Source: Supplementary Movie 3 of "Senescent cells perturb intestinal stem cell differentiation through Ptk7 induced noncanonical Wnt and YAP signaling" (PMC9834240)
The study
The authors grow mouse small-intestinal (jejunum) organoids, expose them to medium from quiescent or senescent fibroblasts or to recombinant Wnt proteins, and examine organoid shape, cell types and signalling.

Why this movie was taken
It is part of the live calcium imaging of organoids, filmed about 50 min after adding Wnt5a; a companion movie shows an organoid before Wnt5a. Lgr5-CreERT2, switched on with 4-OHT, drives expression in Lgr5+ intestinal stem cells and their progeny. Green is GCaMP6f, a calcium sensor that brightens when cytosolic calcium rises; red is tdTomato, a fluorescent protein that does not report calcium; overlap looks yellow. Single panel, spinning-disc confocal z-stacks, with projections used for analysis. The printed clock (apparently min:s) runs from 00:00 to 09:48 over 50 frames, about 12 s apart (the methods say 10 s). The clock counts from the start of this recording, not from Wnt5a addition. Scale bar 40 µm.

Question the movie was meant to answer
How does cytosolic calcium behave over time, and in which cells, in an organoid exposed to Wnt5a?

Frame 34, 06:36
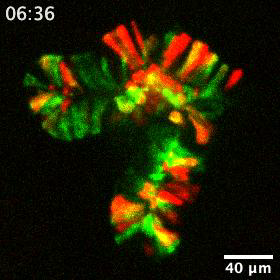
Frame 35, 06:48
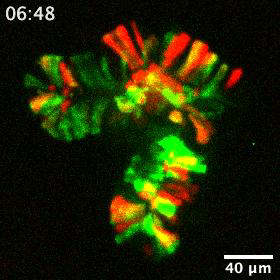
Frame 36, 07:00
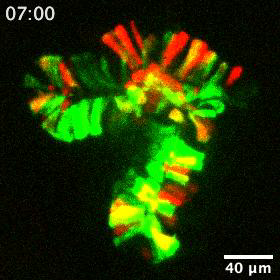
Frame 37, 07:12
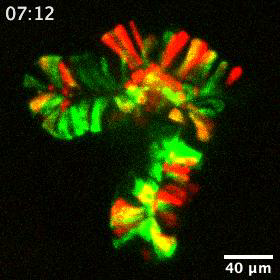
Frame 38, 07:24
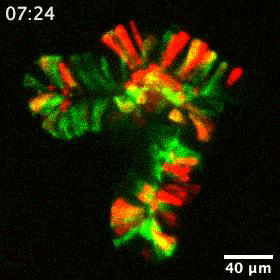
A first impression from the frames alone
The pulse recruits the wall facing the active lobe but not the opposite wall around the same lumen. Seen: at 07:00 the left lobe's lower wall fills with calcium while the opposite wall stays dim. That opposite wall has working sensor, because it fires at 08:12. Established: the two walls of a bud normally share one lumen, with their bases facing outward into the matrix. Inference: a messenger diffusing in the lumen should reach both walls, so the pattern favours a basal, extracellular signal across the gap between lobes, or relay along one side of the epithelial sheet. Different receptor levels or refractoriness in the opposite wall could also explain it.

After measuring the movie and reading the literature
Calcium pulse lights only one wall of bud
In one mouse gut organoid, filmed about 50 minutes after adding Wnt5a, one calcium pulse lit one wall of a bud but not the wall facing it across the bud's midline, and 72 seconds later the silent wall lit up while the first stayed quiet.

The tests that would settle the mechanism, apyrase on either side, gap-junction or P2Y1 block and fast 3D imaging, are not in this paper and cannot be run on the files. What follows is one pulse and one converse event in one organoid.

The left bud has two rows of tall cells facing each other across a midline. A calcium pulse began in the lower bud at frame 34 and grew at frame 35 while both rows were quiet. At 07:00, 30 of 30 patches in the row nearer the lower bud rose by more than 30 units; in the facing row 0 of 30 did. Its median change, +7, is about the stray-light level. The lit area stops near the midline. Red is steady and the shift is 0.8 px.

The silent row can respond: at 08:12, 27 of 30 of its patches rose, and 0 of 30 in the first row. The silent row had no wall-wide event before 07:00, so refractoriness does not explain its silence then. It may explain the first row's silence at 08:12, so the converse event is weaker evidence that the walls are independent.

A small molecule in a shared slit should reach both rows within a frame. A luminal messenger is therefore disfavoured, if the rows share one open lumen and both were competent; neither was tested. The first reader's jump across the gap is not established. A spot at the root of the gap brightened a frame early, and dim tissue from there to the left wall rose by 38-51 units where stray light reaches 19-28. A right-hand cluster not facing the gap also fired. Relay along the sheet fits at least as well.

Several measurements weaken that reading. Cells beside the early spot flash alone at other times. The bridging tissue falls to baseline at 07:12 while the wall is still bright, and wall and bridge first appear in the same frame, so their order is unknown. The distance test has a 4 um margin.

Movie 2, before Wnt5a, has only small transients and Movie 1 shows another crypt, so wall selectivity was not testable. Nothing here credits it to Wnt5a.

The paper prints this frame and plots the spikes (Fig. 5c,d); its supplements measure peaks, not space, and I found no text on spread. ADP/P2Y1 calcium waves in gut epithelium are known. What is left is the one-wall restriction: real here, mechanism open, a new case of a known kind.

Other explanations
1. Basal extracellular messenger crossing the gap between lobes (first reader's preference), 20%. For: both lit regions border the bay; ADP/P2Y1 waves are known in gut epithelium. Against: the right cluster fires away from the bay; the bridging tissue responds; LOW-a at 64 um fires while UP-d at 68 um does not, a weak test because the margin is 4 um and the basal face of UP-d is screened.
2. Luminal messenger with the upper wall not competent at that moment (receptors, cell type, threshold), 20%. For: baseline green differs, 45-113 upper against 70-115 lower, overlapping. Against: 27 of 30 upper patches respond 72 s later.
3. Walls with separate or closed lumens, 10%: cannot be excluded in a projection and would void the lumen argument.
4. Refractory upper wall, <3%: at most 1 of 30 patches active in any earlier frame.
5. Independent firing to bath Wnt5a, 3-5%: ordered growth in frames 34-36 argues against it.
6. Drift, focus, projection artefact, <2%: red steady, 0.8 px shift.

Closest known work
Nearest, PMC7891116 (opened, passages; a commentary on Chang-Graham 2020, whose original the search did not return): ADP/P2Y1 intercellular calcium waves in intestinal epithelium, reduced by apyrase, and ADP-P2Y1 calcium signalling in human enterocytes under basal conditions. Same: multi-cell calcium wave in gut epithelium. Differs: virus trigger, human/simian cells. Left as new: only the one-wall restriction and its converse, in one mouse organoid.
PMC11740935 (opened, passages): organoid-monolayer waves through NSP4 and P2Y1; no facing walls.
PMC10790754 (opened, passages): waves need IP3 receptors; MA104 cells.
PMC6658527 (opened, passages): 3D enteroids measured as wholes, so walls are not resolved.
PMC5640625 (abstract only): astrocyte waves by gap junction nearby and extracellular ATP farther away.

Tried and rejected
Straight-line distance as the only rule: weakened, not excluded (64 um fires, 68 um does not). First distance map counted noise pixels as lit and was redone. Haze as the cause of the bridging signal: rejected as sole cause, +38 to +51 against a 95th percentile of 19-28. Spot as a habitual flasher: not supported, no other event in this movie, <=+11 in Movie 2, though neighbours flash. Drift, focus, bleaching: rejected. Wall-wide events in Movie 2: none, with a detector that finds frames 36 and 42. Literature on wall-specific waves: none found.

